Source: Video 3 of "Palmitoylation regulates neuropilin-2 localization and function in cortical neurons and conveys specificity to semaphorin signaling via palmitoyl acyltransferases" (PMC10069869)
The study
The authors ask whether palmitoylation, the attachment of a fatty acid to cysteines, matters for where Nrp2 sits in cortical neurons and for what it does there. Nrp2 is a co-receptor for the secreted cue Sema3F.

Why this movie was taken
It is a fluorescence recovery after photobleaching (FRAP) recording of a cultured wild-type mouse cortical neuron (from E14.5 embryos, about 10 days in vitro) expressing the Nrp2 triple mutant TCS, in which three transmembrane/juxtamembrane cysteines are replaced by serine, which cannot be S-palmitoylated. A companion movie shows wild-type Nrp2. Green is pHluorin fused to Nrp2; it is bright at neutral pH and so mainly reports protein at the cell surface. Single panel, live confocal, 63x objective. A region containing the main dendritic process was bleached. The methods give one image every 30 s, five before bleaching and 31 after (15.5 min); the file seems to hold more distinct frames than that, so its exact timing is unsure. No clock, scale bar or bleach-region mark is visible in the first and last frames.

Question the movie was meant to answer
How does the fluorescence of this mutant Nrp2 behave in the bleached region over time, and how is the protein distributed on the neuron?

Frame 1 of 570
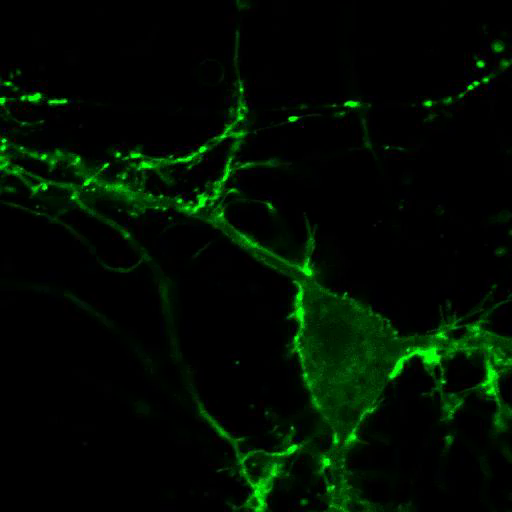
This cultured cortical neuron carries neuropilin-2 (Nrp2), a single-pass receptor that binds Sema3F and, in other work, signals with plexin-A3 to limit spines on the apical dendrites of cortical pyramidal neurons. The TCS mutant lacks three cysteines near and within the membrane span, so it cannot receive the fatty acids there that might hold Nrp2 in particular membrane domains or steer its traffic. Bleaching the main dendrite will test how freely the mutant is replaced: unbleached receptors can diffuse in along the membrane or arrive by exocytosis, while immobile bleached receptors would keep the region dark.

The neuron appears to be in its pre-bleach state, since Nrp2 signal runs unbroken from the soma through the thick main dendrite to its branch point. The mutant reaches the surface: it traces the soma's edge, both sides of the dendritic shaft and fine filopodium-like protrusions. Its coverage is fairly continuous on the shaft but uneven, with brighter patches on the soma margin, at branch bases and farther out along the dendrites, where membrane may be folded or receptor concentrated. The dim haze within the soma probably combines out-of-focus membrane with receptor in the near-neutral ER. The thin beaded processes nearby are probably axons, of uncertain origin.

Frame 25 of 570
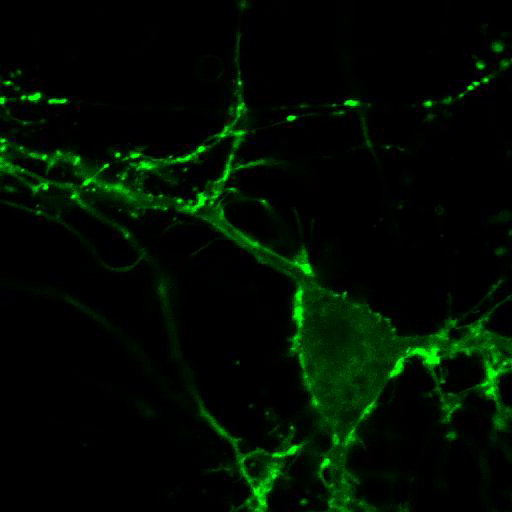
The neuron keeps its mutant Nrp2 distribution nearly steady while its thin protrusions remodel. No bleach has taken effect along the main dendrite: receptor signal still runs without a gap from the soma to the branch point, on both edges of the shaft. The bright patches on the soma margin and at the base of the opposite dendrite also persist. That could mean retained receptor or folded membrane through which receptor keeps exchanging; steady brightness cannot tell these apart, which is why bleaching is needed.

The clearest change is at the base of the main dendrite, where a forked protrusion becomes stubbier, then ends as a broad, bright foot carrying two fine, separated filaments. Filopodia beside the opposite dendrite also shift. Actin assembly and retraction probably drive this, with Nrp2 carried along in the membrane, although thin tips may also move out of focus. The cell appears healthy and active, so later local brightness changes could partly reflect moving membrane.

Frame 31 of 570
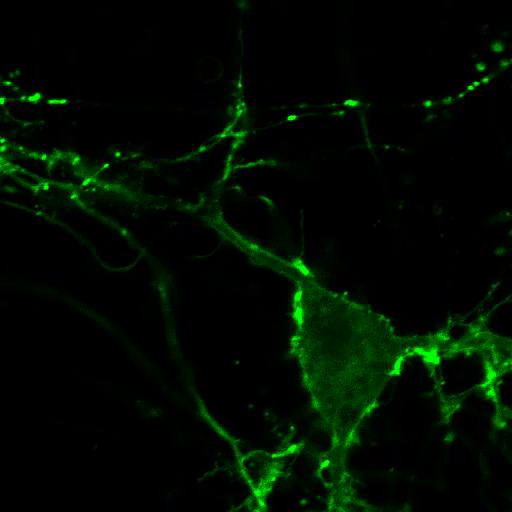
The bleach has now hit the neuron, destroying the fluorescence of mutant Nrp2 around the main dendrite's branch point while leaving the receptor molecules and the dendrite in place. Signal drops in a single image to about a third of its earlier level at the branch base and in the dendrite just beyond, slightly lower in the finer branch arching above, and to about half at the base of the upright branch. The bright beads and clusters along these branches vanish with it. The soma and the opposite dendrite keep about 95% or more of their signal, so this is not a cell-wide loss of receptor. The shaft loses roughly 15% beside the junction and almost nothing nearer the soma.

A faint dendritic outline persists in the bleached zone, shading up toward the unbleached far dendrite. It could be incompletely bleached receptor or unbleached receptor that has already entered; one image cannot separate these. Bright membrane on both sides can now supply mutant Nrp2 by lateral diffusion. Receptor in acidic vesicles, where pHluorin is dark and probably largely spared, could add signal on exocytosis.

The cell keeps remodelling: the foot at the dendrite's base becomes compact, with only one filament clearly visible.

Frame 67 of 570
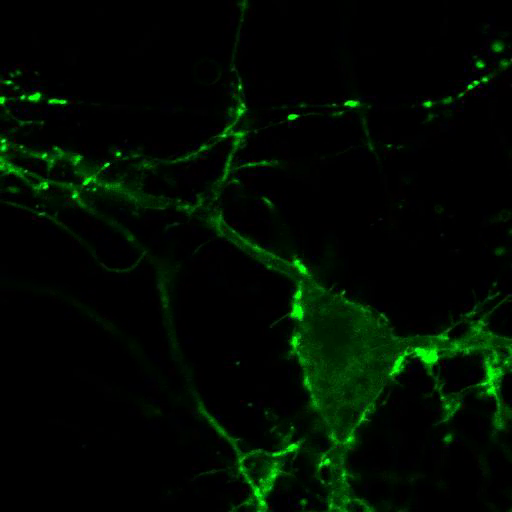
Mutant Nrp2 repopulates the bleached dendrite quickly but only partly. Just beyond the junction, receptor signal climbs from about a third to about 45% of its pre-bleach level, most steeply in the first few images and then more slowly. The junction itself gains in the first image or two and then levels near 40%. The initial slope, brighter toward the unbleached far dendrite, flattens as the middle fills, and the unbleached shaft beside the junction dims from about 84% to 67%. This pattern fits lateral exchange of bleached for unbleached receptor, although a change in the shaft's shape or focus could also dim it. No bright front sweeps in and no sudden spots appear, so small exocytic events cannot be excluded but are not needed. Receptor returns as a smooth film on the dendritic shaft, whereas most of the bright beads and clusters lost at the bleach do not reappear.

The bright patches on the soma margin and opposite dendrite base largely persist. Protrusions continue to turn over: the upright filament at the main dendrite's base disappears, while a fine one appears on the adjacent soma flank and a small loop forms on the opposite soma edge, probably through actin remodelling.

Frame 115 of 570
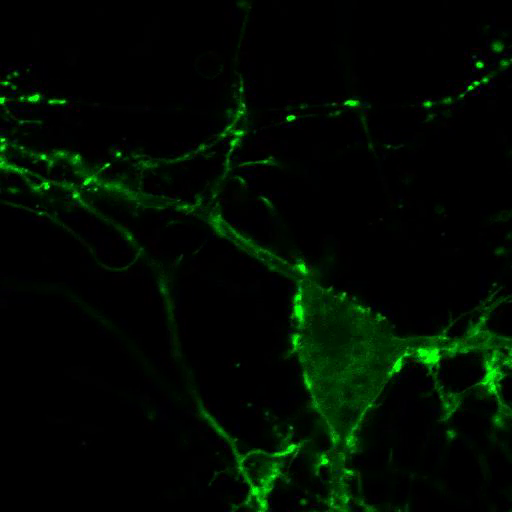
Mutant Nrp2 in the bleached dendrite approaches a plateau. The dendrite just beyond the junction rises only from about 45% to 49% of its pre-bleach signal and the junction from about 41% to 45%, so the fast refilling is nearly over while half or more of the original signal is still missing. Receptor brightness shades into the neighbouring shaft, where a bright patch now meets the junction, with no sudden new spot. A slowly exchanging pool, or lost receptor-rich protrusions, could explain the shortfall. The upright branch does the opposite and dims, at its bleached base and less strongly along its unbleached farther part, so tilt or focus drift is a better reading than failed refilling.

On the unbleached soma, the large patches on the margin and at the opposite dendrite's base persist. The flank between the two dendrites changes most: its nearly continuous rim resolves into a row of small bright points, while the loop and the fine filament on the other flank are lost. An unbleached process running past the soma also spreads a faint triangular veil at its bend, which touches a fine strand and then shrinks, probably a transient actin-driven sheet carrying receptor.

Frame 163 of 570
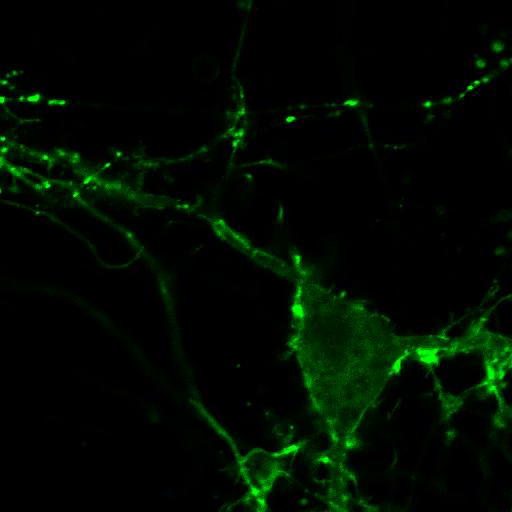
Mutant Nrp2 shows no clear further refilling of the bleached branch point over this interval. Receptor instead resolves into two sharper edges along the adjoining shaft, which looks pinched partway along, while the link to the farther dendrite and the base of the upright branch fade. A gradual focus or shape change probably explains this better than receptor loss: an optical section through the middle of a tube shows surface receptor as two lines, and sloping membrane drops out of view. Apparent recovery here is therefore hard to judge by eye.

On the unbleached soma, the row of bright points between the two dendrites thins to a few short ruffle-like marks, and the protrusion at the main dendrite's base becomes more upright. These receptor-bearing protrusions keep turning over, probably through actin. The large patch at the opposite dendrite's base persists, whereas the patches on the other soma margin partly condense around one bright spot, so some receptor-rich sites are stable and others rearrange.

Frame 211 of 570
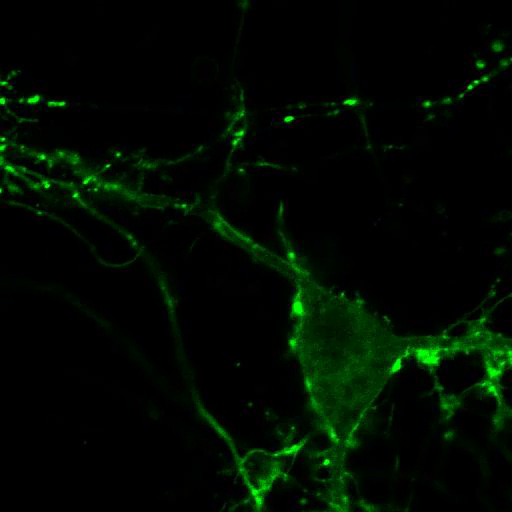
Mutant Nrp2 again links the shaft, the bleached junction and the base of the upright branch, so their earlier fading was not lasting receptor loss. The pinch in the shaft also disappears and its edges run continuously into the soma, which supports a focus or shape change. The junction looks slightly fuller, but for the same reason this is weak evidence for further recovery. The dendrite just beyond changes little, so any entry of unbleached receptor is now slow.

At the main dendrite's base, the receptor-bearing stub first spreads sideways, then becomes a long, thin filament midway through the interval and persists. A separate segment already lay along its path, so the filament may have tilted into the optical section as well as grown by actin assembly.

The soma's largest patches hold their positions while small spikes on the flank beside them recede, leaving a smoother rim. The mutant's large-scale unevenness therefore outlasts the turnover of individual protrusions.

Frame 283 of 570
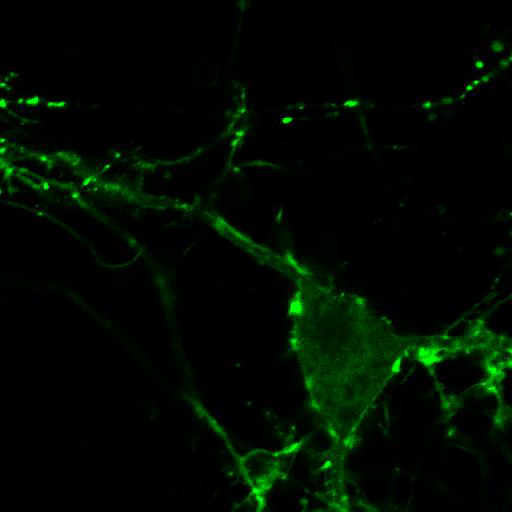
Mutant Nrp2 shows no net refilling of the bleached region over this interval. The dendrite just beyond the junction stays at about half, and the junction at just over a third, of their pre-bleach signal, while the adjoining shaft shows two receptor-lined edges and the base of the upright branch stays faint. The receptor pool that could exchange quickly has therefore probably done so, and the rest exchanges too slowly to register here. The bleached zone's edges have not visibly sharpened or advanced. An unbleached process running past the soma fades and blurs along its middle stretch, so focus is probably still shifting, which limits any reading of small differences.

The long filament at the main dendrite's base holds for most of the interval. Its foot then spreads into a bright streak along the shaft, and its middle disappears, leaving an isolated distal segment. The filament has therefore probably bent or tilted out of the optical section rather than simply retracted.

The soma's large receptor-rich patches barely change while fine spikes near them keep shifting, again separating stable sites from mobile protrusions without showing whether receptors exchange within those sites.

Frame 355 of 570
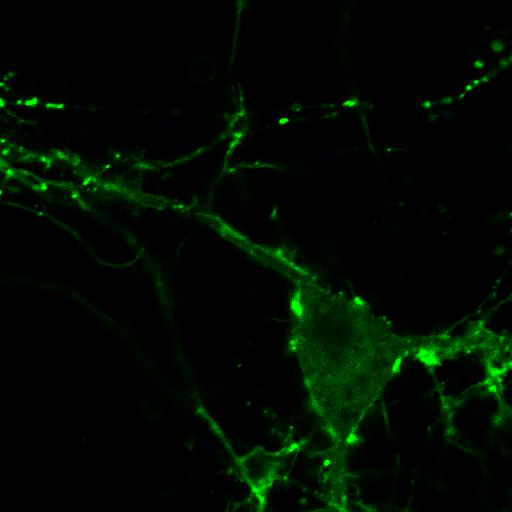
Mutant Nrp2 again runs in a nearly unbroken line from the shaft through the bleached junction into the dendrite beyond, closing the gap left at the previous time point. This is a change of outline and not added receptor: the junction's total signal stays at about a third of its pre-bleach level and the dendrite beyond at about half. The gap has closed and reopened before, and an unbleached thin process far from the cell also becomes clearer, so a shift in focus probably explains it. The upright branch's base is still faint, and there is no visible front or sudden delivery.

At the main dendrite's base, the bright streak gradually gives way to a tuft of short spikes, and the two receptor-lined shaft edges reach the soma more cleanly. The isolated distal segment of the former filament shrinks but survives.

On the soma flank between the two dendrites, one receptor-rich spot becomes brighter and more compact, and late in the interval a fine filament appears beside it, perhaps a ruffle folding and a new filopodium. The patch at the opposite dendrite's base holds its place, as before.

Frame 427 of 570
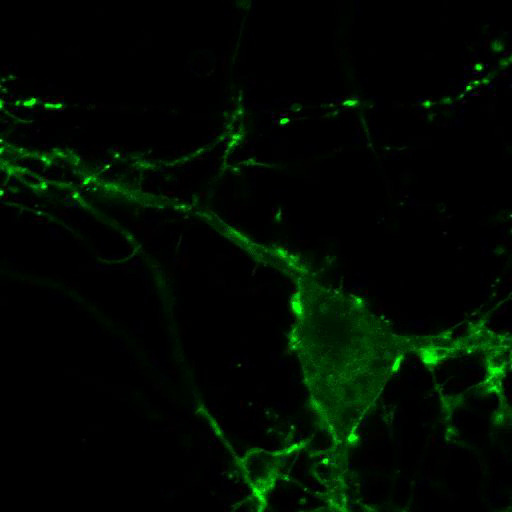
Mutant Nrp2 makes no further gain in the bleached region. Receptor still bridges the shaft and the dendrite beyond, but the bridge thins: the junction slips from about 33% to 27% of its pre-bleach signal while the dendrite just beyond stays near half. A loss at the junction alone fits membrane there leaving the optical section better than receptor turning over. Unbleached thin processes elsewhere change in opposite directions, one fading and another clearing, so focus still limits any reading of small differences.

The neuron's protrusions are more active than its bleached zone. At the main dendrite's base, the tuft of spikes gives way to a small receptor-lined loop midway through the interval, then to a row of bright patches along the shaft edge, probably a membrane ruffle folding and collapsing. On the flank beside it, the compact spot rounds up, then dims and flattens, while its neighbouring filament disappears and new short spikes emerge. That spot was thus transient, unlike the patches on the other soma margin and at the opposite dendrite's base. Those keep their positions, although the latter has shrunk since the recording began.

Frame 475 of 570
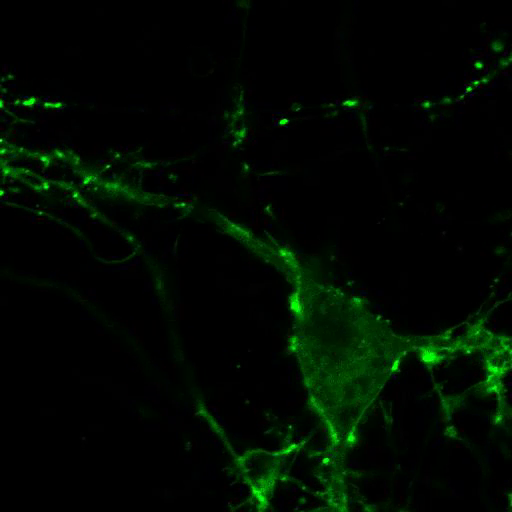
Mutant Nrp2 drops out of view at the bleached junction, and the gap between the shaft and the dendrite beyond reopens. The junction falls to about a fifth of its pre-bleach signal and the upright branch's base almost vanishes, yet the dendrite just beyond still holds about 45%. Bleached zones do not normally lose recovered receptor this way. The arching branch and the base of the upright branch also thin gradually into isolated pieces, while the shaft's two receptor-lined edges blend into a more even, hazy band. These slow, joint changes fit the dendrite tilting or the focal plane shifting, so they say little about receptor exchange.

At the main dendrite's base, the row of bright patches reorganises into a nearly continuous band that curves across the neck toward the stable patch on the soma margin. This could be a membrane fold or a different slice through the surface. A fine filament emerges from the patches midway and persists, probably a filopodium. The large patches on the soma margin and at the opposite dendrite's base stay put, so the mutant's broad distribution is unchanged.

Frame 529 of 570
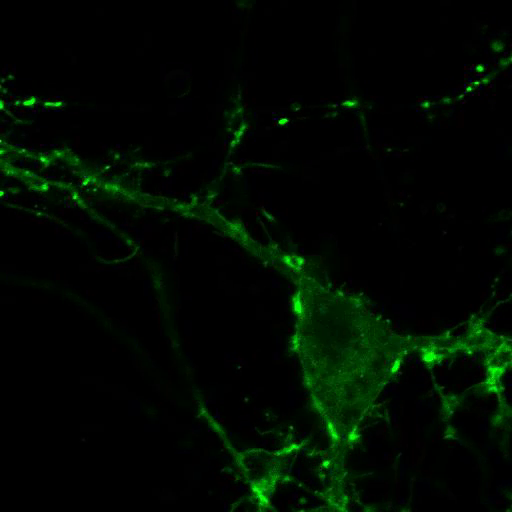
Mutant Nrp2 comes back into view across the bleached junction. The gap beyond the shaft closes step by step, and by the end receptor runs along both the dendrite and the base of the upright branch, now joined to it. Junction signal doubles, from about 20% to 42% of its pre-bleach level, while the dendrite just beyond barely changes. Such a local return after an apparent loss points to focus or tilt more than new receptor entry. It does show that the junction holds fluorescent mutant receptor, at about the level it had reached in the early refilling, so the faintness of the upright branch is not evidence of failed refilling.

At the main dendrite's base, the fine filament lengthens alongside the shaft and then shortens and fades, while the receptor-rich band separates from the soma-margin patch and opens into a small, bright-rimmed loop, probably a refolding ruffle. On the soma's opposite flank, a fine curved filament appears, then gives way to short branching spikes, probably through actin remodelling. The large patches stay in place, so the mutant's uneven surface pattern persists.

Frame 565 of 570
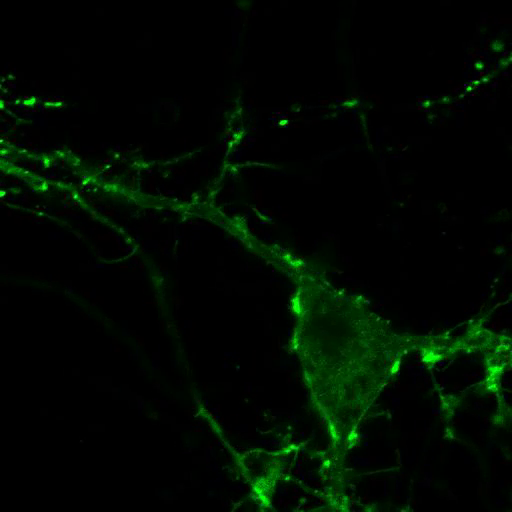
Mutant Nrp2 holds steady in the bleached junction as the recording ends. Receptor stays continuous with the shaft and the dendrite beyond, and the base of the upright branch becomes better defined without a sudden delivery. The junction ends at about 40% and the dendrite beyond at about half of their pre-bleach signal, against roughly three-quarters in other unbleached processes, which have faded during imaging, and nearly all of it in the soma. The shaft has refilled as a smooth film that joins the adjoining shaft without a sharp bleach border, but the dense beads and clusters seen on these branches before the bleach have mostly not returned. At least part of the mutant pool is therefore probably mobile; drifting focus keeps the exact fraction uncertain.

At the main dendrite's base, the small receptor-lined loop closes into a compact, crooked patch, probably a ruffle folding down. The isolated filament segment bends and lengthens, and a faint arch finally appears between it and the shaft, which suggests that much of this protrusion lay outside the optical section. The large soma-margin and opposite-dendrite patches persist, smaller than at the start, so the mutant remains widespread but uneven on soma and dendrites.

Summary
Nrp2 is a membrane receptor, so fluorescent receptor can re-enter a bleached dendrite by lateral diffusion or exocytosis. The file holds 95 distinct images, five before the bleach and 90 after; if the stated 15.5 min applies, they are about 10 s apart, but this is a guess, so I give frame numbers. Before bleaching (frames 1-25), the TCS mutant covered the soma, the main and opposite dendrites and fine protrusions, continuously but unevenly. By frame 31 the bleach had cut signal to about a third at the main dendrite's branch point and in the dendrite just beyond, while the soma stayed bright. Receptor then returned fast but partly: the dendrite beyond rose to about 45% by frame 67 and 49% by frames 109-115, then stayed near half to the end. The unbleached shaft beside the junction dimmed as the bleached zone gained, and no sudden delivery was visible, so lateral entry is probably the main route. From frame 163 the junction's outline faded and returned several times (lowest at 475, back by 529) while the dendrite beyond held steady, so focus or tilt probably explains this. Filopodia and ruffles turned over throughout, whereas the large receptor-rich patches on the soma margin and at the opposite dendrite's base kept their places while shrinking.

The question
The mutant recovers part of its fluorescence in the bleached region. In the dendrite just beyond the junction, where focus disturbed the signal least, it rises from about 32% to 49% of the pre-bleach level, half of that gain coming within about two to three images, and then plateaus. This recovers about a quarter of the lost signal without correction, and more if the fading of unbleached processes to about 77% is allowed for. Some of the mutant is therefore probably mobile, and the rest exchanges slowly or was lost with its protrusions. The junction is less reliable because of focus (frames 163, 475, 529). The mutant spreads widely and rather continuously over soma and dendrites, with uneven patches, from frame 1 to 565. In the companion wild-type movie, Nrp2 instead sits in many discrete puncta on soma and dendrites, and its bleached dendrite segment hardly recovers, staying at about 15-19% of its pre-bleach signal throughout. The two cells fit the idea that the cysteines help hold Nrp2 in stable puncta and that losing them leaves it more diffuse and mobile. One cell each, with different bleached regions, cannot prove this; quantified curves from many cells are needed.

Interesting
1. Receptor-rich patches on the soma margin and opposite dendrite base outlast nearby protrusions, although they condense and shrink. They could be retained receptor or stable membrane folds. Their persistence is clear; the cause is uncertain. Bleaching single patches alongside a membrane dye and z-stacks would test for exchange.

2. Receptor-bearing membrane remodels repeatedly at the main dendrite's base, from forked protrusion to filament, loop and crooked patch. This could be a local hotspot of actin activity. I am confident of the remodelling, but not that it depends on Nrp2. An actin reporter, actin inhibitors and a membrane-marker control would test this.

3. After bleaching, the dendritic shaft refills as a smooth film, but most of the dense beads and clusters on the bleached branches do not return. Receptor on these protrusions might exchange more slowly than receptor on the shaft, or the protrusions may have been lost or moved out of focus. I am fairly confident of the difference, less so of the cause. Volumetric FRAP with a second membrane colour, or single-molecule tracking, could separate these.

